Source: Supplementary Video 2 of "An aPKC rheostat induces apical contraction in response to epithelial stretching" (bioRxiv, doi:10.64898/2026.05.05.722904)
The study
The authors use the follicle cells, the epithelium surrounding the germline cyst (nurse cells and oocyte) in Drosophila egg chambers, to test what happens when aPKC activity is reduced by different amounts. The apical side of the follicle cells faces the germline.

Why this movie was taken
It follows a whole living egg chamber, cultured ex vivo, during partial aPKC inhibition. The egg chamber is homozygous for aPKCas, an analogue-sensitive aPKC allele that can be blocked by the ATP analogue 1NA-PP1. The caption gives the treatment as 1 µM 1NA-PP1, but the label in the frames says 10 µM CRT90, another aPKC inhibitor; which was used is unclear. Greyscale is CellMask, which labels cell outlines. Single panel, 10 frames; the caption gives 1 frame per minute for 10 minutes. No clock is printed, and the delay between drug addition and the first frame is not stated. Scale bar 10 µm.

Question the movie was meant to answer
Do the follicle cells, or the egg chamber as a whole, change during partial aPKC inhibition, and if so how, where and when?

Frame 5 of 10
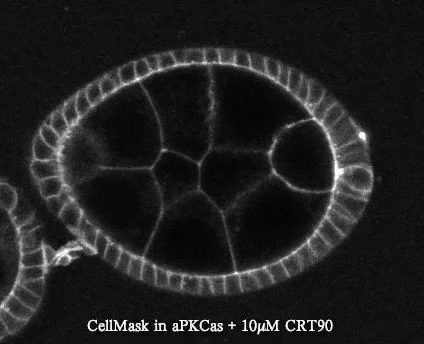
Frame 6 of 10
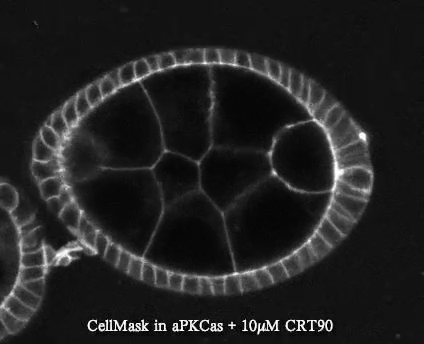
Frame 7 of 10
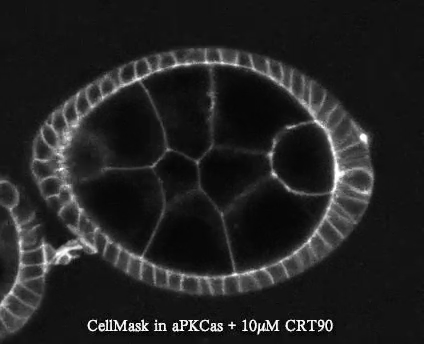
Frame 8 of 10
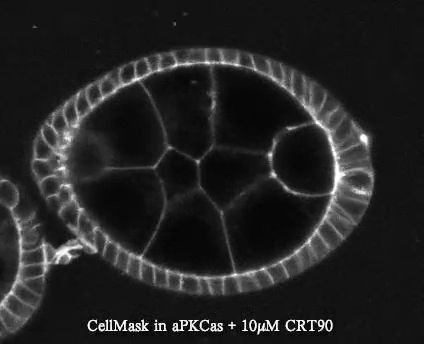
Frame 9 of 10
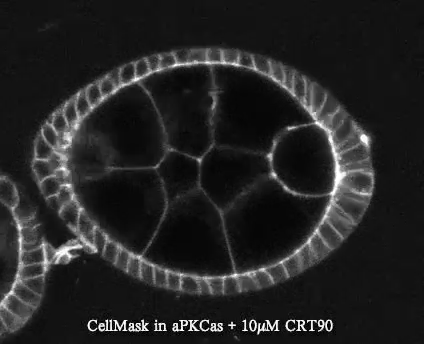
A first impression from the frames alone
The anterior apical surface crumples into CellMask-rich beads, while the posterior apical surface contracts but stays largely smooth. Seen: the anterior interface changes from a fairly continuous line to bright folds and spots near the apical ends of neighbouring cells, and this persists from frame 6 to the end. The posterior interface brightens but remains mostly continuous although its cells also heighten and lean. Inference: the two poles may absorb excess apical membrane differently, for example because the posterior cells are held to the oocyte surface and the anterior cells only to nurse cells, or because anterior apical tension becomes uneven between cells. Membrane uptake or local detachment from the germline could look alike.

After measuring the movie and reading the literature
Front-end cell surfaces turn patchy in one chamber
In one fly egg chamber treated with an inhibitor of the polarity kinase aPKC, the cell surface lining the front end became coarse and clumpy while the surface facing the oocyte became more even, but a single image plane cannot show whether the clumps are folds, vesicles or a slanted view.

Partial aPKC inhibition makes follicle cells contract the surface facing the germline. The first reader saw the front of the chamber crumple into beads while the back stayed smooth. The tests that would settle this, a z-stack and an untreated CellMask movie, do not exist here, so its cause stays open. The count is one chamber of one.

What is seen: between frames 5 and 6 the anterior apical line breaks into bright patches that persist, mostly at the apical ends of lateral membranes. Contrast along the traced anterior pole rises from 0.106 in frame 4 to 0.172 in frame 10 with separate bootstrap intervals, but frame 1 was already 0.141 and overlaps. Over the oocyte, contrast falls from 0.102 to 0.062 between frames 1 and 10 with separate intervals. Saturation and lateral drift do not explain these changes.

Much goes against the original wording. Bright spots do not increase (24 to 18), and neither 2D texture nor depth-averaged heterogeneity rises overall. Of seven nurse-cell-facing sectors, five rise and two fall, none with separate intervals from frame 1; two of the risers are posterior. The posterior sector shortens only from 155 to 151 px, the anterior from 155 to 143, and the midbody not clearly. These are fixed-angle sectors, not tracked cells. Brightening is shared with the neighbouring chamber.

Other movies are mixed. In S3, the one assessable uniformly treated chamber, the anterior myosin line does not crumple. S4 and S5 show anterior deformation, but both are mosaic, and in S4 the polar cell leaves focus.

The mechanism is untested. The anterior band was wider than the posterior from frame 1, and haze lies beside it, as a slanted cut would give. I favour membrane gathered at constricting cell borders, seen obliquely (0.5), over folds (0.15), vesicles (0.15) or a mainly optical change or detachment (0.2). Fig 4A does show bright subapical puncta in constricted cells, not discussed in the text.

The idea that oocyte attachment evens that surface has support from EM of untreated chambers, but two apposed bright membranes could hide texture, and adhesion was not perturbed.

The preprint reports constriction and rounding from this movie; Figs 4 and 5 were viewed. Passages searched say nothing of regional clumping. What is left as new is one regional texture difference in one chamber.

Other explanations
1. True folding of excess apical membrane (0.15). For: wavy Rok line in S5, fragmentation in S4. Against: no resolved fold in S2; single plane; both supporting chambers are mosaic; S3 negative.
2. Uptake into subapical vesicles (0.15). For: Fig 4A shows discrete bright round puncta just below the apical surface of constricted aPKCas cells (the grey stain is not named in its legend). Against: those puncta are round, occur around the chamber and beside some RFP+ cells; S2 clumps are irregular and joined to lateral membranes. No tracer.
3. Mainly optical (z drift or rotation), or local detachment (0.2). For: wide anterior band from frame 1, rising haze, S4 polar cell defocus. Against: XY drift is small and the posterior polar-cell landmark stays visible; no dark gap seen. Z drift was not measurable.
The reader's separate idea, that attachment to the oocyte keeps that surface even: about 0.2. For: oocyte sector contrast falls with separate intervals (1 of 1 chamber); EM of untreated chambers shows interdigitated membranes there. Against: that EM paper reports cadherin contact declining by stages 7-8; the line is brighter and made of two apposed membranes, which could hide texture; 0 of 7 nurse-cell-facing sectors rise from frame 1 with separate intervals. Adhesion was not perturbed.

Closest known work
Nearest opened: source preprint 10.64898/2026.05.05.722904. Same constriction with myosin and Rok; no regional comparison of surface texture. Left as new: only the regional texture difference, in one chamber.
- PMC8282337, opened (passages): aPKC inhibitor and Yurt; Yurt-driven apical constriction and apical myosin in follicle cells; no regional membrane texture in passages read.
- PMC9454453, opened (passages): EM of untreated chambers; oocyte-facing follicle cells have convoluted, interdigitated apical membranes, others flat or wavy with short protrusions. Same regional boundary, static, untreated.
- PMC10883949, opened (passages): posterior anchoring cells keep tight contact with the oocyte; E-cadherin and filopodia suggested; stages 9-10, no aPKC inhibition.
- PMC3753550, not opened (abstract): apical endocytosis flattens the embryo surface.
- PMC13199287, not opened (abstract): anterior follicle cells form apical E-cadherin spot junctions with nurse cells late in oogenesis.
- The preprint's ref 28 (optogenetic aPKC) was not found in three searches.

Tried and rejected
- First polar unroll and two tracing attempts failed and were discarded. A check's apparent elongation is invalid because its mask merged the neighbouring chamber; rounding was not measured.
- 'More beads' rejected: count 24 to 18.
- 'Nurse-cell-facing surfaces turn patchy' as a general rule rejected: 5 of 7 sectors rise, 2 fall, 0 of 7 with separate intervals from frame 1.
- Midbody apical contraction was assumed in my first version; sector length does not show it, so that point is withdrawn.
- Saturation as the cause of posterior smoothness rejected. Pole-specific brightening rejected.
- S4 flank roughness rejected as unreliable. S3 judged by eye only.
- Sectors in a check were chosen after seeing the movie, and adjacent samples are correlated, which weakens the intervals.

